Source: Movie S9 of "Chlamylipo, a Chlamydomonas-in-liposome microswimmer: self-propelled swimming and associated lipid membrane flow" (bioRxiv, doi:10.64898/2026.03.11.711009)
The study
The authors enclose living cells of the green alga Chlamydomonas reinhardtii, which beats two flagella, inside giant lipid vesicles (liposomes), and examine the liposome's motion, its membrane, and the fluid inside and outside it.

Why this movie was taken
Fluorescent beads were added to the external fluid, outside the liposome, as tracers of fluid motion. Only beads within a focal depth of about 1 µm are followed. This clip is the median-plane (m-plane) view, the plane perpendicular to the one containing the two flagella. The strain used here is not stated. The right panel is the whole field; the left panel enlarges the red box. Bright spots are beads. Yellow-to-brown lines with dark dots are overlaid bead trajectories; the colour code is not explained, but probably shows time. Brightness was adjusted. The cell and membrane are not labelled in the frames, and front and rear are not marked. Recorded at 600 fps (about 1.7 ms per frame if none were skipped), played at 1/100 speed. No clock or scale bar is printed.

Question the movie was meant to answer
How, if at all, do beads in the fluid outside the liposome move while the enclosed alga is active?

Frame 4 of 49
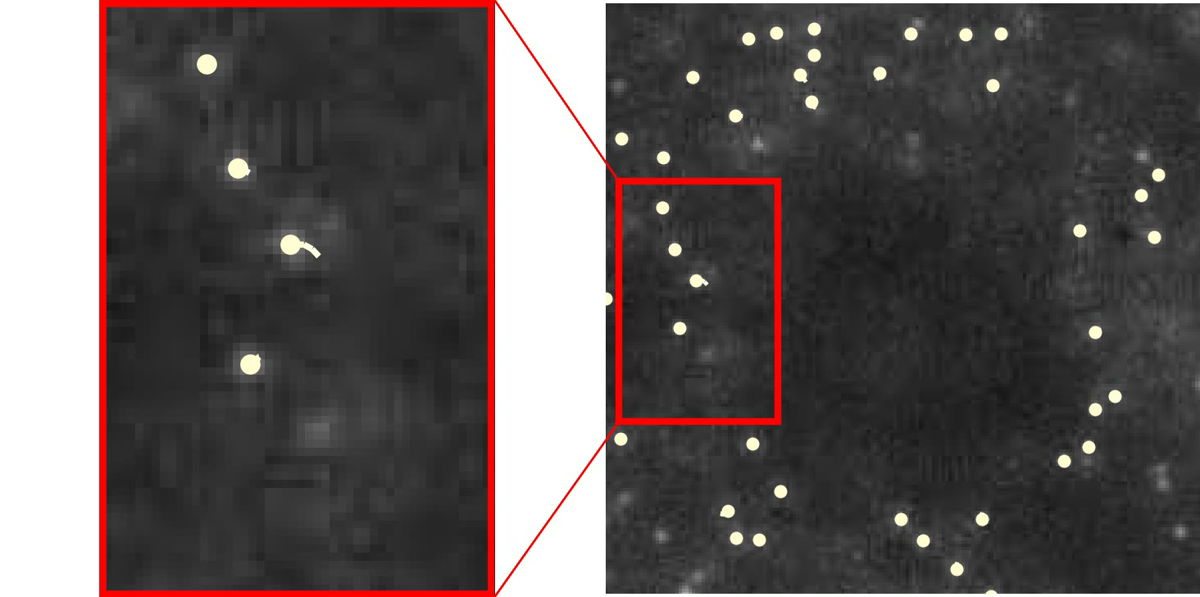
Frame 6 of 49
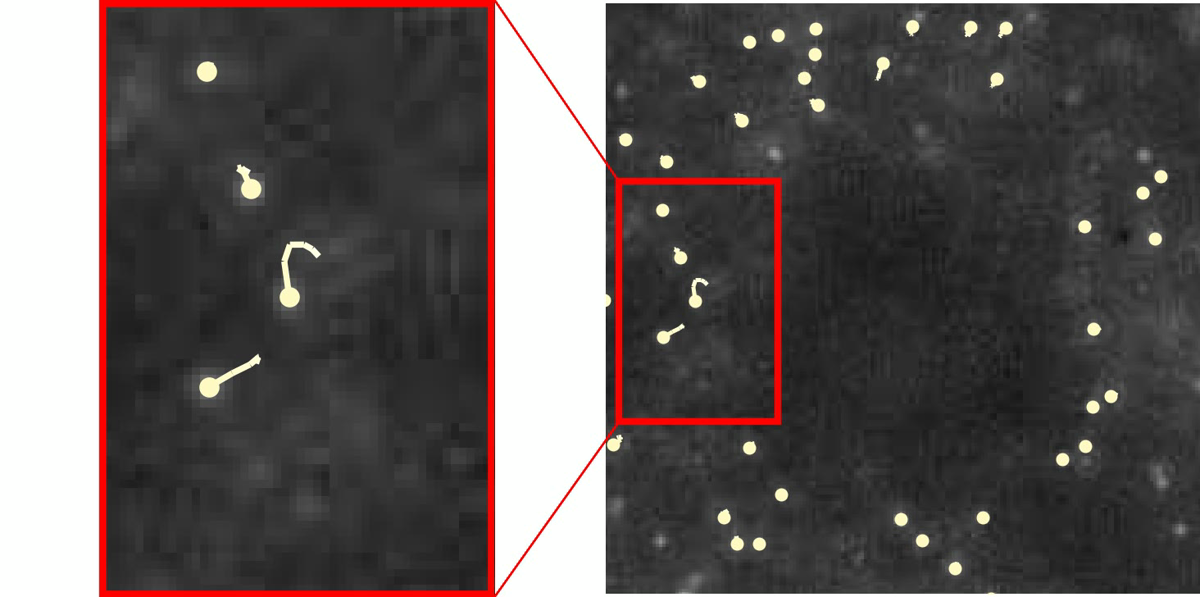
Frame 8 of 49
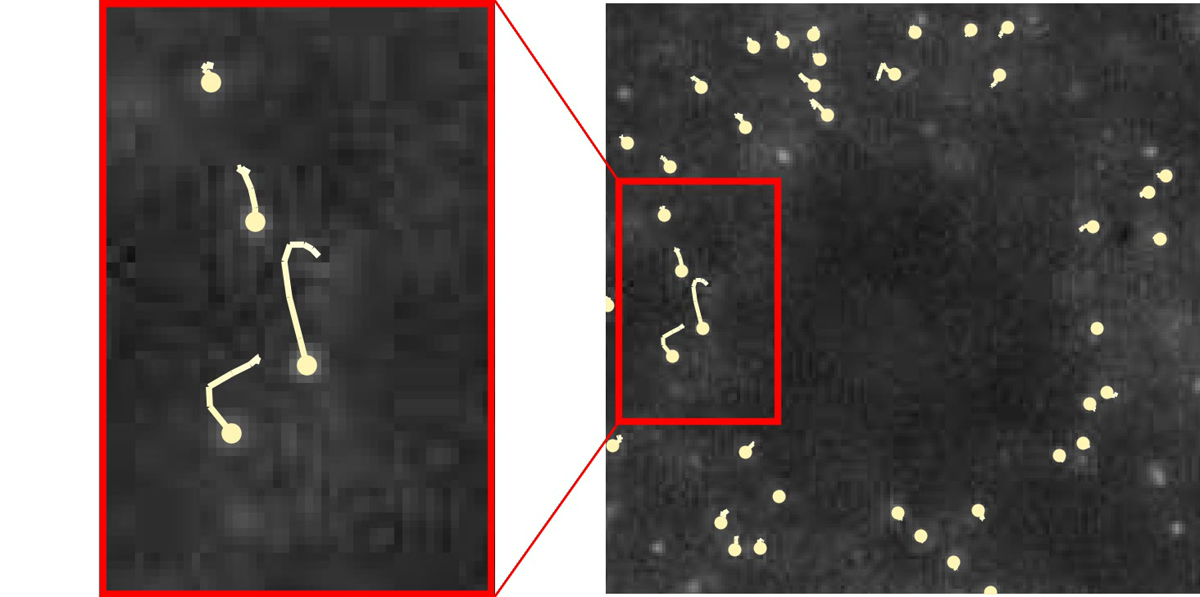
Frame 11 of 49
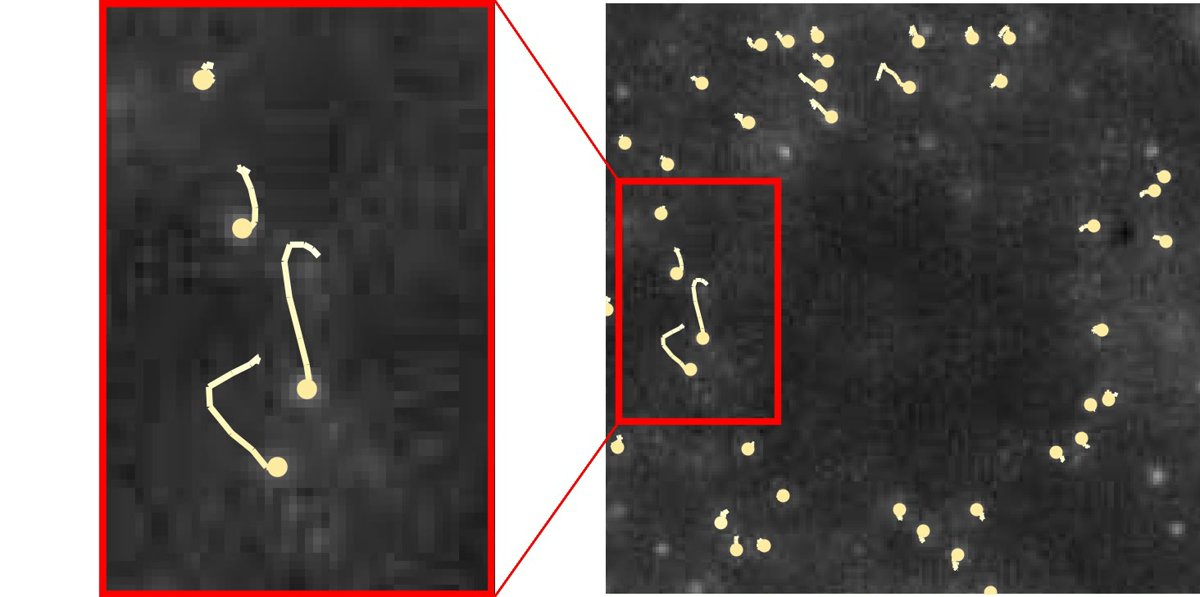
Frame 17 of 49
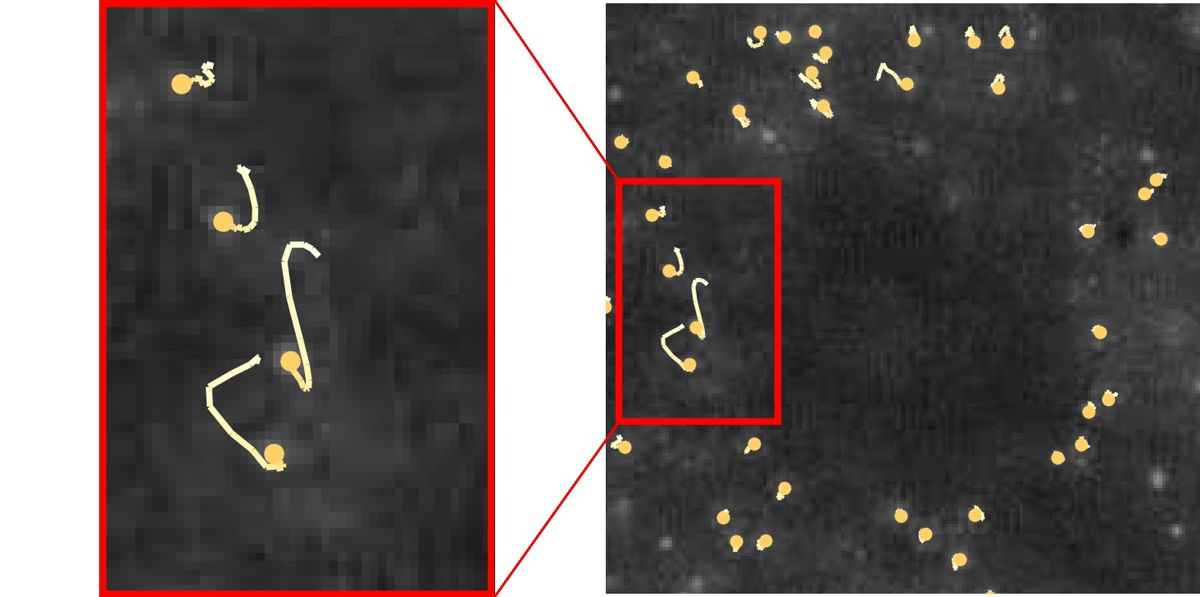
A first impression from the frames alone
Beads outside the liposome ratchet forward: each cycle is outward, then along the edge, with only a weak, offset return. The frames show the once-nearest bead pushed outward, run along the edge, pause, then recover only about a fifth of the run on a different path, in two successive cycles. Established: in viscous flow a boundary that retraces its sequence leaves no net displacement, whatever its speed. Inference: the membrane, or the lipids in it, follows a non-reciprocal sequence, so the alga can pump outer fluid through a closed, passive bilayer. This bears directly on how an enclosed swimmer could propel its container. Membrane and flagella are unseen, and bulging cannot be separated from lipid dragging.

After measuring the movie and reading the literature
Caged alga ratchets outside fluid, already reported
In one lipid bubble with an alga sealed inside, three tracked beads in the outside fluid were pushed backward on each of two flagellar beats and came back only 14-27% of the way, which the source paper already plots and explains.

The cause cannot be tested here: no film shows membrane and outer beads together, outer beads around an inactive cell, a second vesicle, or depth. What can be tested is the motion, and the first reader saw it correctly. 

Beside a vesicle holding a beating alga, outer beads move in unequal steps. In 6 of 6 bead-cycles (3 beads, 2 beats, 1 vesicle) a backward run is followed by a return of 14-27%. The once-nearest bead runs 3.9 then 3.7 µm, peaking near 700 µm/s, and recovers 22% and 17%. The drawn tracks lie on raw beads in Movie S11, an unannotated recording that contains this clip, to about a tenth of a pixel for three of the four beads in the box. The beat is about 40 Hz; distant regions lack that rhythm. 

Some details do not hold. A clear outward step occurs in 3 of 6 bead-cycles, the main bead's loop changes sense, and the run shrinks to about a third or less by the third beat. Seven beads above the vesicle step rightward nearly in time with the left beads, while eight on the right hardly move on balance. 

What happens later is mixed. In the next clip, S10, the left group drifts the other way. Over a second the summed x motion above and below swings at about 4 Hz and nearly cancels, but the summed y motion above does not, and only 3 of 15 followed beads returned to under half their displacement after 0.24 s. So a direction change with rotation is seen; neither full payback nor lasting pumping is shown. 

Bulk drift is unlikely: far beads barely move, and the vesicle's shadow travels up-left at roughly 9-14 µm/s, unlike the left beads. Failure to return implies non-reciprocal total boundary motion by Stokes reversibility. Bulges that form in front, sweep back and vanish in another vesicle are a fitting cause, but lipid flow cannot be separated. 

This is essentially in print. Fig. 4 plots these tracks; the text describes circular motion, front-to-back drift and 4 Hz migration; the Discussion calls the deformation time-irreversible and credits it with pushing water backward. The journal version, PMC13333194, agrees. Only return fractions and left-top timing are unstated. 

One by-product: Fig. 4 assigns backward flow to the 'median' plane, Fig. 5 and the Discussion to the flagellar plane. The two flank flows suggest S9 views the flagellar plane, which is inference. The finding is real and ordinary for this paper.

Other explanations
1) Lipid and inner-flow drag alone, no bulge: about 0.1. Cannot be separated here; the missing outward step in B fits it, D's step does not.
2) Rotation of the beat plane alone leaves the cycle open: about 0.05. For: third beat weak. Against: two similar beats, while a 4 Hz reversal spans about 5 beats.
3) Whole-vesicle drift or background flow: about 0.03. Against: far-right region nets -1.5, +1.9 px in 1 s; vesicle moves up-left at about 40-60 px/s, left beads down at about 215 px/s.
4) Tracking or overlay artefact: about 0.01; excluded for A-C by raw S11.
5) Return out of plane: untestable.
6) Lasting net pumping versus payback: undecided. Summed x motion at top and bottom swings 8-10 px at 4.1-4.3 Hz and nets -0.4 and +1.3 px in 1 s. Against payback: summed y at top nets -28 px; left nets -94, -45 px (unreliable); and of 15 long-lived beads that moved over 4 px during S9, only 3 ended 0.24 s later at less than half that displacement, 9 had any reduction, 6 had moved farther (counted from the printed list).

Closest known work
Nearest, opened by passages: PMC13333194, the journal version of the same work; same external flow, same explanation, same label conflict in the Fig. 4 caption. Left as new: only the return fractions and the left-top timing, in one vesicle.
PMC12931262 (opened by passages): rotating particle in a lipid vesicle drives inner flow, membrane slip and vesicle motion; shares force transfer through a fluid membrane, but needs a nearby substrate and does not beat.
PMC8758135 (opened by passages): flow around bare Chlamydomonas, beat-averaged, with an estimate of the oscillating part, citing Guasto 2010; no membrane.
PMC9407364 (term search found no match, so abstract only): bacteria extrude vesicle tubes that act as flagella.
PMC7892747 (not opened): theory of a droplet driven by an enclosed squirmer.

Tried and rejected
Repeated frames, overlay error, bulk or whole-vesicle transport. Claim of full payback over a rotation dropped: only 3 of 15 beads came back to under half. S11 left-region drift not used: 3.9 beads per frame, gaps near the end, linker recovers about 7 px of a 10 px run, vesicle advances into the area. Vesicle speed is approximate: the shadow merges with neighbouring dark areas after 0.5 s. First template match used a wrong scale (replaced by 18); first disc detector over-counted trails (replaced by 16).

